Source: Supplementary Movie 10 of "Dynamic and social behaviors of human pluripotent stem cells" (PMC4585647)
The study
The authors use non-invasive time-lapse imaging of human pluripotent stem cells, in growth and in differentiation conditions, to measure how individual cells and colonies behave and to ask whether behaviour relates to cell fate.

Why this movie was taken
It follows human embryonic stem cells (H9 in the matching figure) during targeted differentiation towards vascular progenitors. Small colonies of about 50-100 cells were put in chemically defined medium with Activin A and BMP4 for 2 days, followed by VEGF and bFGF for 6 days; which part of this schedule the movie covers is not stated. Single panel, grey transmitted-light image that looks like phase contrast; no fluorescent marker is visible. Imaged in a Nikon Biostation incubator microscope; the general protocol is one frame every 10 min for up to 96 h, with medium changed every 24 h. The printed text in the corners is too small to read here, so the exact times and scale are unsure.

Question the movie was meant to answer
How do the appearance, arrangement, movement and division of the cells behave over time in this medium?

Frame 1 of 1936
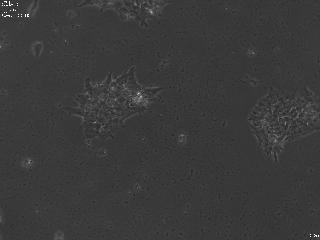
The human embryonic stem cells start as small adherent colonies, separated by open substrate that they could later spread into. Pluripotent cells normally live as a tight epithelial sheet: E-cadherin junctions hold neighbours together, actomyosin tension along the colony rim keeps the border smooth, and integrins anchor the basal side to the matrix. In other work, Activin A and BMP4 act through SMAD2/3 and SMAD1/5 to push such cells through a primitive-streak-like state into mesoderm, with loss of E-cadherin and an epithelial-to-mesenchymal transition; VEGF and bFGF then support vascular progenitors. The movie asks whether that change of fate appears as changed cell shape, cohesion, migration and division.

At this point the cells are still cohesive, packed so closely within each colony that single outlines are hard to trace. The edge cells, however, already extend pointed protrusions, and the border bows inward between them, as expected where contractile cells pull between discrete adhesions. This could be ordinary spreading after plating or an early response to the factors; one frame cannot separate them. A bright mound in the central colony is probably piled, rounded or dying cells. The few isolated cells outside are mostly small and rounded, probably poorly attached or dying, since dissociated hESCs survive badly alone.

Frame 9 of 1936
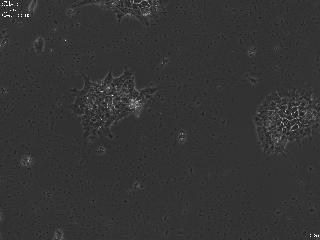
The colonies are pulling in rather than spreading, so cohesion and contraction outweigh outward crawling. The right-hand colony withdraws its pointed lower extension and its free left flank moves inward, leaving a rounder, more compact outline. The central colony loses the long protrusions on its left side, which were still present midway, while the spikes on its upper and right edges persist. Rim cells are therefore releasing some adhesions and keeping others. Actomyosin contraction driven by RhoA and ROCK, transmitted through cadherin junctions, would probably produce this; the trigger could be the new medium, handling or the factors.

Cell boundaries inside the colonies now stand out as a mesh, which may mean tighter packing and taller cells, although a focus shift would also sharpen them. Nothing here suggests an epithelial-to-mesenchymal transition: no cell is seen migrating out. The bright mound persists, and the isolated cells barely move, consistent with poor attachment. No division can be resolved.

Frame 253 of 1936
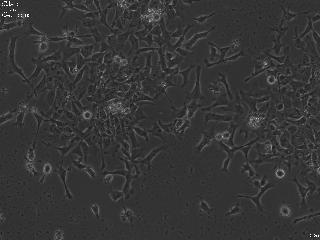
The colonies are coming apart into individual migrating cells, the clearest sign so far of an epithelial-to-mesenchymal transition; the earlier contraction was only transient. The change runs from the rim inward. The colonies first spread and their cell mesh coarsens, with protrusions all round the edge; then a few spindle-shaped cells detach, and escape accelerates until elongated and branched cells fill much of the space between colonies. The centres stay denser, probably because inner cells keep more neighbours and have less free substrate.

Activin and BMP4 signalling probably drives this, through SNAIL-type repressors that lower E-cadherin while Rac-driven protrusion takes over, as in primitive-streak mesoderm. Shape alone cannot prove mesodermal or vascular fate.

Rounded, bright-rimmed cells now appear at changing positions, and some lie in pairs. At least some are dividing: late in the interval a cell beside the right-hand colony rounds up, becomes a bright pair and flattens into spread cells again, all within about a dozen frames. Others may be dying. Division therefore adds to the larger population, alongside dispersal and probably cells entering from outside the field.

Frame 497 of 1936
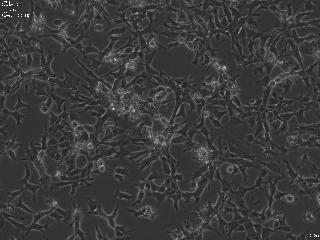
The dispersed cells first fill the free substrate, then begin pulling together into a network. Through the first half of the interval, spindle-shaped and branched cells spread into the empty area below the colonies until the original colony territories can hardly be told apart, so the mesenchymal-like state persists. Rounded, bright-rimmed cells, some paired, are most numerous around mid-interval and sparser now. Several go through division in view: a spread cell rounds up, becomes a touching bright pair and flattens again within about a dozen frames. Proliferation therefore helps the filling, though some rounded cells may be dying.

Later, the cells join into strands around smooth-edged gaps, one of which opens in the upper centre near the end. Below the centre, elongated cells align radially around a bright, piled cluster, as expected if contractile cells pull on neighbours and matrix and guide one another along tension lines. Renewed cell–cell adhesion, perhaps through N- or VE-cadherin, could stabilise this. Endothelial cells form similar networks, but so do other mesenchymal cells, so the pattern alone does not show vascular fate.

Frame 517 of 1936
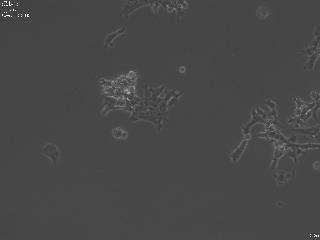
Until the cut, the cells keep remodelling their network instead of settling into fixed tubes. Elongated cells bridge and subdivide the large upper-central gap, while the piled clusters persist as hubs with cells radiating from them. Contraction into strands therefore coexists with crawling into free substrate. Rounded, bright-rimmed cells stay common, fluctuating without a clear rise, so the division rate cannot be said to change here.

The sparse cells now in view are almost certainly another field or recording: no gradual detachment precedes the switch, and the dense population cannot be matched to them. This is not mass death. Here the cells have barely dispersed. One colony combines a piled, bright part with a thin, flat sheet whose rim curves inward between pointed adhesions, suggesting tension between anchored points. Near it, other cells already form elongated, branched chains, so cohesion varies between groups. Whether this is an earlier stage of differentiation or simply a sparser plating cannot be told from one frame.

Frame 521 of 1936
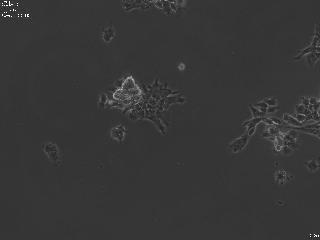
The cells are drawing themselves in and tightening their contacts, much as the first colonies contracted. In the left-hand colony, the loose piled part has become a lobed mound with a smooth, bright rim, as expected if cadherin junctions and actomyosin tension pull cells into a taller mass. The sheet beside it stays attached: its rim is spikier, and one long protrusion now reaches out below. On the right, thin branched cells are plumper and clustered with clearer borders, though still bridged. The lone spindle cell above the colony has shortened to a compact form with fine spikes, so contraction does not require neighbours.

Renewed RhoA–ROCK contractility is a likely cause, perhaps after a medium change or washout of a plating ROCK inhibitor, if one was used. The background darkens over the same few frames, just as at the start of the first field, so both contractions follow the start of a recording and probably answer fresh medium or handling. The retraction fits within four frames; no missing time is needed to explain it. The earlier branched shapes were therefore not a settled mesenchymal state.

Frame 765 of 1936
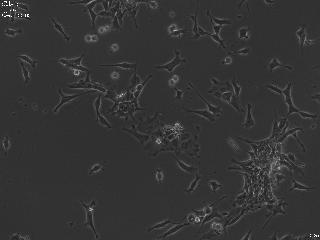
The cells repeat the sequence of the first field: compaction gives way to scattering, again consistent with an epithelial-to-mesenchymal transition. Spindle and branched cells soon leave the left-hand colony, and most of its flat sheet disperses. The separated cells keep crawling and changing contacts without closing into a network, probably because they are too sparse to pull on one another.

The bright mound behaves differently. It rounds up, then appears to travel as a unit toward the right-hand cells, ringed by radially attached cells, while a granular cluster left behind stays almost in place; stage drift therefore cannot explain the movement. Retained cadherin adhesion and uneven pulling by neighbours could move it. Late on, its smooth rim disappears where a larger, looser mass now lies, so it has probably flattened and merged with cells below.

The scattered cells also divide. Near mid-interval, two crawling cells above the mound each round up, become a bright pair and respread as separate spindle cells within about twelve frames, so the mesenchymal-looking state does not stop proliferation. The stationary cluster sits on thin, spread cells, and its granularity may reflect dying cells.

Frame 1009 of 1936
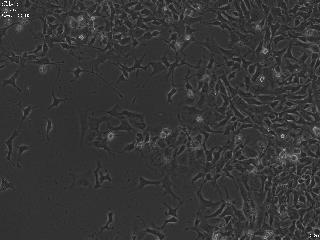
The cells are now shifting from scattering to collective expansion, building a crowded but still mesenchymal-looking population. The right-hand mass loosens first: its compact interior opens into distinguishable spread cells, and its front advances toward the centre. A gap within it persists for a while, then fills. The upper right fills late and quickly, so cells entering from outside the field probably add to local division. Division itself is visible on the sparse left, where late in the interval an isolated cell rounds up, splits into a touching pair and respreads; other rounded cells may be dying.

Crowding does not restore the original smooth colonies. Elongated cells crisscross or align in parallel bundles around small gaps, as expected when motile cells guide one another by contact and renewed cadherin adhesion. This supports the idea that network formation depends on density, since cells on the sparse left remain mostly separate and branched.

The granular central cluster gives way to a patch of spread cells that joins the advancing population, so it was not simply a dying remnant. None of this establishes vascular fate.

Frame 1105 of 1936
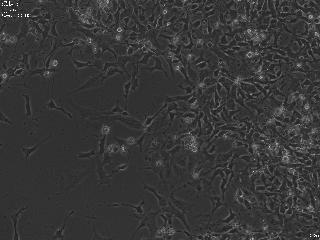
The population is now condensing more than advancing: the dense side packs further, while the left stays sparse and its cells keep crawling separately. Within the crowd, the earlier parallel bundles break up into less ordered, shorter-looking cells. Later, elongated cells line up radially around a small bright focus, which sharpens towards the end. This repeats the radial hubs of the first field, supporting the idea that density favours them. Contractile cells probably pull on a shared focus through cadherins and matrix, aligning neighbours along the tension.

At the margin, cells join end to end into a strand linking the crowd to the central group, with open substrate on either side, an early network-like arrangement.

Bright, rounded cells and granular clusters become more common. A few are mitotic: near the central group, two cells round up, pair and respread within a few frames each. But the group's other rounded cells last through much of the interval, and a granular cluster beside it also persists. Prolonged rounding fits poor attachment, piling or death better than division, so bright cells cannot simply be counted as proliferation.

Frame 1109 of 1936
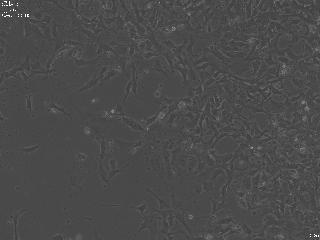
Many loosely held cells have probably been washed off, while the spread, adherent cells stay. Bright rounded cells and granular clusters disappear across the field in one step, including most of the group beside the central strand and the cluster at the lower margin: only about a quarter of the bright spots keep their place, against four-fifths over an ordinary step. The spindle cells on the sparse left and the strand linking crowd to centre keep nearly the same positions, so any pause was short. The background brightens at the same step, as it did at the start of both earlier recordings, so this is probably a restart with a medium change; the weaker contrast may also hide some cells and fine protrusions.

This supports the earlier reading that many bright cells were poorly attached or dying, since mitotic cells alone would not vanish together. A few bright cells appear in new places, either resettled or newly rounded.

Within the crowd, the radial hub loses its bright focus, but a strand still runs through it. The bright material may therefore have been loose cells above the layer, and the hub's pulling role is less certain. A rounded gap below remains open, its curved border still lined by cells.

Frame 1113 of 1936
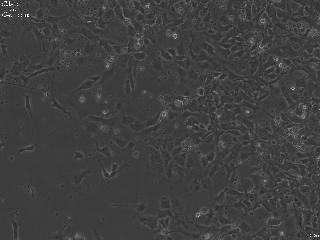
The adherent cells keep their anchorage but seem to draw in, becoming shorter and plumper, which resembles the contraction after the earlier brightness drop. The spindle cell above the central strand shortens toward its lower end, leaving bright granular material where its upper end lay, and many crowd cells now have compact, distinct outlines. Increased RhoA–ROCK contractility after a medium change could explain this, although sharper contrast also makes borders clearer. The retraction runs alongside the darkening background, as at the start of the sparse field.

Attachment persists elsewhere: the paired parallel spindle cells and several isolated cells on the sparse left barely move. The strand's arm toward the crowd also remains, while the arm toward the centre is thinner or fainter. The curved gap in the crowd is less distinct, perhaps because cells have moved into it.

Rounded bright cells are conspicuous again, but mostly in new places, and several are blurred discs over substrate that was bare. Contrast has largely returned, yet few of the earlier bright spots come back at their old positions, so the washout reading holds: loose cells were lifted and are settling elsewhere, while others may have newly rounded up. So many together need not mean a burst of division.

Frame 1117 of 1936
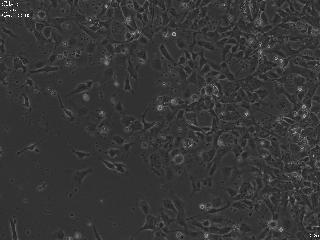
The adherent cells keep contracting and rearranging their contacts, so the strand bridging crowd and centre was only a temporary link. Its long arm has separated from the bright cell at the crowd's edge and now appears as a short, branched cell. The tension probably outlasted a cadherin contact or a matrix adhesion, although the cell could also have let go as it crawled.

Other cells still hold on under load. At the crowd margin, slender cells form straight, angular borders around a small open space, and a neighbouring group has gathered into sharp-cornered, tightly joined cells. On the sparse left, one spindle cell trails a thin tail behind a compact body, as when the rear releases slowly, and the paired cells below the centre are shorter and plumper.

Most bright cells now keep their places from one frame to the next, so the recording is probably continuous here and the adherent cells retract and let go within a few frames. In the same study's serum-driven fibroblast culture, colonies also draw in within about an hour of a similar daily step, so this retraction need not reflect the vascular factors. Bright cells and granular clusters persist, some in place, which again argues against counting them all as dividing.

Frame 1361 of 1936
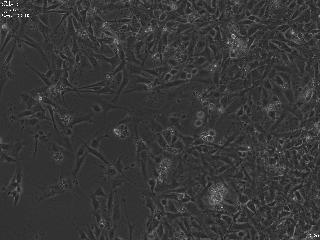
The adherent cells resume spreading and crawling, so their recent shortening was transient, and they carry the network into the formerly sparse left side. The crowd first opens into strands around gaps, including rounded ones on its right side. These gaps shift and are later bridged or filled, leaving that side nearly continuous again. Contraction and cell–cell adhesion probably gather the strands, while Rac-driven protrusion into free substrate closes the holes.

On the left, spindle cells accumulate, mostly from the upper margin, and finally converge on bright foci, joined by a long parallel bundle to cells nearer the centre. This strengthens the density explanation: the same area held separate cells until more arrived. Immigration probably dominates there; division also occurs, since early on a cell below the centre rounds up and becomes a bright pair within a few frames.

Granular clusters near the centre and lower crowd form early and persist, moving little. Such durable clusters are not simply mitotic; they may be piled living cells, dying cells or both. Many single bright discs also drift about without splitting, as loose cells would. The unstable gaps argue against mature vessels, and shape cannot establish vascular fate.

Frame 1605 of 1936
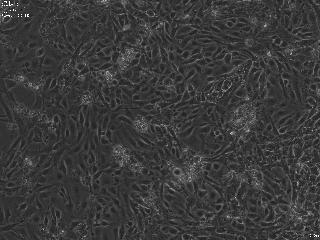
The cells close their network into a nearly continuous layer, so the strands were a passing stage. The closing is interrupted once. Early on the background brightens slightly and contrast dips, probably another medium change; spindle cells on the left then shorten, a long strand there breaks up and bright debris settles. Within about twenty frames the cells regroup into strands around newly cleared gaps, including one near the centre, while the dense right side opens no gaps. Contraction therefore seems to open the tissue only where cells are sparse.

The central gap soon fills, and those on the left persist longer. Spindle cells then advance into the left in parallel streams, and the lower left fills fastest in the second half, leaving only small openings at the left margin. Immigration and division probably both contribute; one rounded cell near the centre becomes a pair. My density explanation needs refining: networks seem to need intermediate density, because further crowding erases them.

Many cells are now shorter and more oval, lying in locally aligned patches, as expected when contact restricts protrusion and guides neighbours. This could be an early return to epithelial- or endothelial-like cohesion, but crowding alone could explain it.

Late on, a tapered group with sharp, beaded borders appears in the upper right, its tip meeting radiating cells. It may be a cohesive, contracting cord or a distinct cell type. Granular clusters persist but shift and change shape, suggesting material carried on the moving layer.

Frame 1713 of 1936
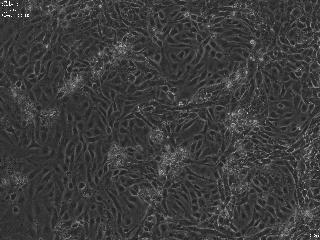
The layer stays continuous, but the cells are now sorting it into dense ridges around flatter, rounded patches. The tapered group in the upper right draws out over the second half into a long, narrow strand reaching the centre, while its upper end becomes granular and its sharp, beaded borders fade. That favours a cohesive cord under tension over a fixed colony of one cell type, although cells may also be crawling along it. On the right and lower right, elongated cells curve around rounded patches, as expected when crowded, contractile cells align with neighbours and form whorls.

In the upper left, scattered granular clusters come together by mid-interval into one oblique band that then persists, while those near the centre change shape but shift little. Cell flow or pulling by the layer below probably gathers them; local piling could add material. Thin dark fibres from the central cluster toward the right-hand ridge suggest some attachment.

This resembles early cord formation, but overgrown mesenchyme also ridges, so vascular fate remains unproven.

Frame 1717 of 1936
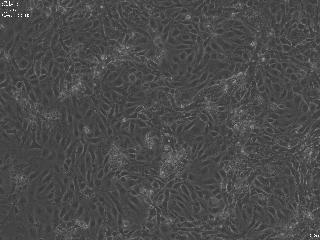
The cells keep their layer, ridges and whorls through what is probably another medium change: the background brightens and contrast falls in one step, as at the earlier apparent washout. The response differs, though. Then, most bright cells and clusters vanished; now the large granular clusters near the centre and the oblique band in the upper left stay in place, though dimmer and partly reshaped. They are therefore probably anchored to the layer by adhesion or matrix rather than resting loosely on it. A few small rounded cells in the lower left are no longer visible and were perhaps washed away.

The strand reaching the centre has become a thinner, continuous line that curves around a smooth patch. Actomyosin tension could have tightened it, but it may instead be the raised margin of a cell sheet, so my cord reading is less secure. The thin fibres from the central cluster are no longer clear; weak contrast may hide them. Division cannot be judged here.

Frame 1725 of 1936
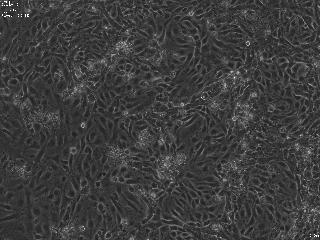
The layer stays continuous as contrast returns, so this confluent tissue withstands the probable medium change better than the sparse network, whose bridging strand soon came apart. Many cells now show compact, distinct outlines, especially on the left. Some contraction is likely, as before, but the sharper image exaggerates it. No large gaps open, probably because cadherin contacts spread the tension over many neighbours.

The strand toward the centre changes most. Its smooth upper line persists at first, then gives way to a broken chain of small, beaded cell outlines beside granular material, while elongated cells now point into the flat patch above it. Its lower end still curves under that patch. This supports a remodelling sheet margin or cell ridge more than a stable cord.

The large granular clusters stay in place but become more compact and sharply granular, supporting anchorage to the layer. A few bright rounded cells persist with small shifts; without visible splitting, division cannot be claimed.

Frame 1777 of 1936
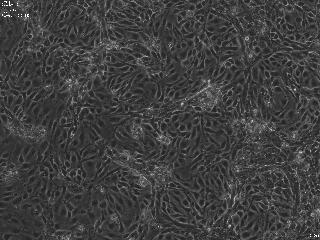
The layer stays confluent while its cells keep redistributing tension and flowing, so confluence has not stopped movement. The clearest change is in the upper right of centre: the loose granular cluster moves toward the centre and is drawn into a wedge. Its upper edge becomes a long, smooth line in the second half, then a shorter, straighter one ending at a small bright cell. Actomyosin pulling between adherent neighbours could tighten this edge, although it may be a sheet margin lifting or folding.

The clusters do not move together, which rules out stage drift alone. The far-left one shifts down and outward and gains a firmer border, one near the centre stretches into an oblique streak toward its neighbour, and the upper-left band loosens. My anchorage reading therefore needs refining: the clusters are probably attached to a layer that itself moves.

Elongated cells also reorganise within the central flat patch, curving and then crossing it while smaller smooth areas appear elsewhere. These whorls and ridges are dynamic, not stable vessels.

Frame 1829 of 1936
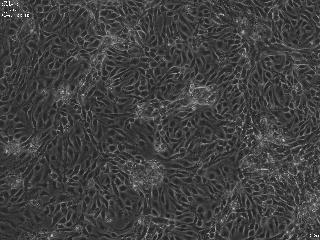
The confluent layer is gathering its loose clusters into fewer, more compact aggregates. Below the centre, the oblique streak and its neighbour draw together during the first half, then round up into one mass, with cells beneath it pointing toward it. Uneven traction from the moving layer could bring the pieces together, and cadherin adhesion with cortical tension could then round them, as in aggregates elsewhere. Local piling may contribute.

Near the wedge, the straight edge is lost early, so it was a transient tension line or fold. Granular material then links the wedge to a smaller cluster that moves up toward it, and late on the wedge becomes a compact body with a bright, partly ring-like rim. In the upper left, the loosened band re-forms as an oblique ridge, while the far-left band ends as two clumps, so gathering is not universal.

Between aggregates, tightly packed cells keep turning in whorls. This resembles mesenchymal condensation as much as vascular assembly, and the granular masses may include dying cells.

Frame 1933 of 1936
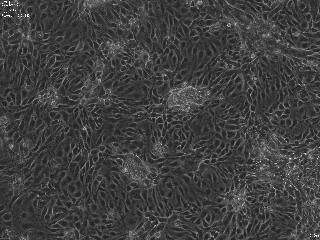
The confluent layer keeps condensing its loose material, most clearly near the centre. The smaller granular cluster beside the wedge is drawn in along their granular link during the first half. The two become one rounded body with a smooth arc on top, which then fills into a solid granular mound. Traction from the layer probably brought them together, with cadherin adhesion and cortical tension compacting them, although piling or dying cells could contribute.

Aggregates do not all fuse, however. The mass below the centre narrows obliquely, and the small cluster between it and the mound stays separate. In the upper left, the ridge arches for a while, then breaks into clumps, so it was no stable cord. In the lower right, a ridge draws into a new focus with cells radially arranged around it, while dense granular material spreads beside it.

Elongated cells left of the mound end up aligned toward it, consistent with tension, while small polygonal cells crowd below. The tissue is still remodelling near the end, without visible tubes; vascular fate remains unproven.

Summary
Human embryonic stem cells in vascular differentiation medium shift between cohesion, held by cell junctions and contractility, and crawling. This movie's clock is unreadable, so times are frame numbers. In the first field, compact colonies (frame 1) contract briefly (9), scatter into spindle-shaped cells (by 253), then form strands around gaps (by 497). By 517 the recording switches to a sparser field, so the two parts are not one continuous history. There the cells compact (521), scatter (by 765) and expand from the right (1009–1105). A restart with probable medium change (1109) removes loose cells and the attached ones shorten (1113); they then spread again and form a shifting network (1361). After another probable medium change (about 1421) a nearly continuous layer closes by 1605, and keeps remodelling into ridges, whorls and granular aggregates to the end (1713–1933). The scattering fits an epithelial-to-mesenchymal transition, probably Activin- and BMP4-driven; cadherins and actomyosin probably shape the later layer. Division and probably immigration both fill the field, in unknown proportions.

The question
The movie answers much of this. Appearance and arrangement are clear: tight colonies (1, 521) become separate spindle or branched cells (253, 765), then networks (497, 1361), then a confluent layer of shorter, aligned cells with mounds (1605–1933). Movement is clear in kind: individual crawling, then streams and flow within the layer. Division is seen directly: crawling cells round up, become bright pairs and respread within about a dozen frames (237–245, 389–397, 673–689, 985–1001), so scattered cells still divide. Its rate is not measurable, because many other bright cells persisted unsplit or vanished together (1105–1109), and no clear division could be followed in the late layer. Speeds cannot be given: two other movies of the study print 10 min per frame, but at that interval the second field would last nearly ten days, longer than the eight-day schedule. Without markers, vascular fate is unproven, and without a matched control medium the changes cannot be assigned to the factors.

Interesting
First, network form seems to depend on density: strands appear at intermediate crowding and are erased near confluence (1105–1605). Density may therefore matter as much as vascular fate. Confidence is moderate; plate graded densities with and without VEGF, and stain VE-cadherin.

Second, sparse cells shorten, lose a bridging strand or open gaps around probable medium changes (1109–1117, 1421–1437), whereas crowded cells in the same field at 1421, and the confluent layer at 1717–1725, open no large gaps. Shared tension may protect them. Colonies in the study's serum-driven fibroblast movie also draw in at a similar daily step, so the response is probably to handling or fresh medium, not to the vascular factors. Confidence is moderate, since contrast also changed and events are few; image continuously through mock and real changes, with ROCK inhibition.

Third, granular clusters move with the layer and some fuse into compact mounds while others stay separate (1777–1933). They could be mesenchymal condensations, distinct cell types or dying material. Confidence is high that they gather, low on identity; use viability dyes, lineage markers including CD31 and OCT4, and sparse labelling to separate flow from local growth.

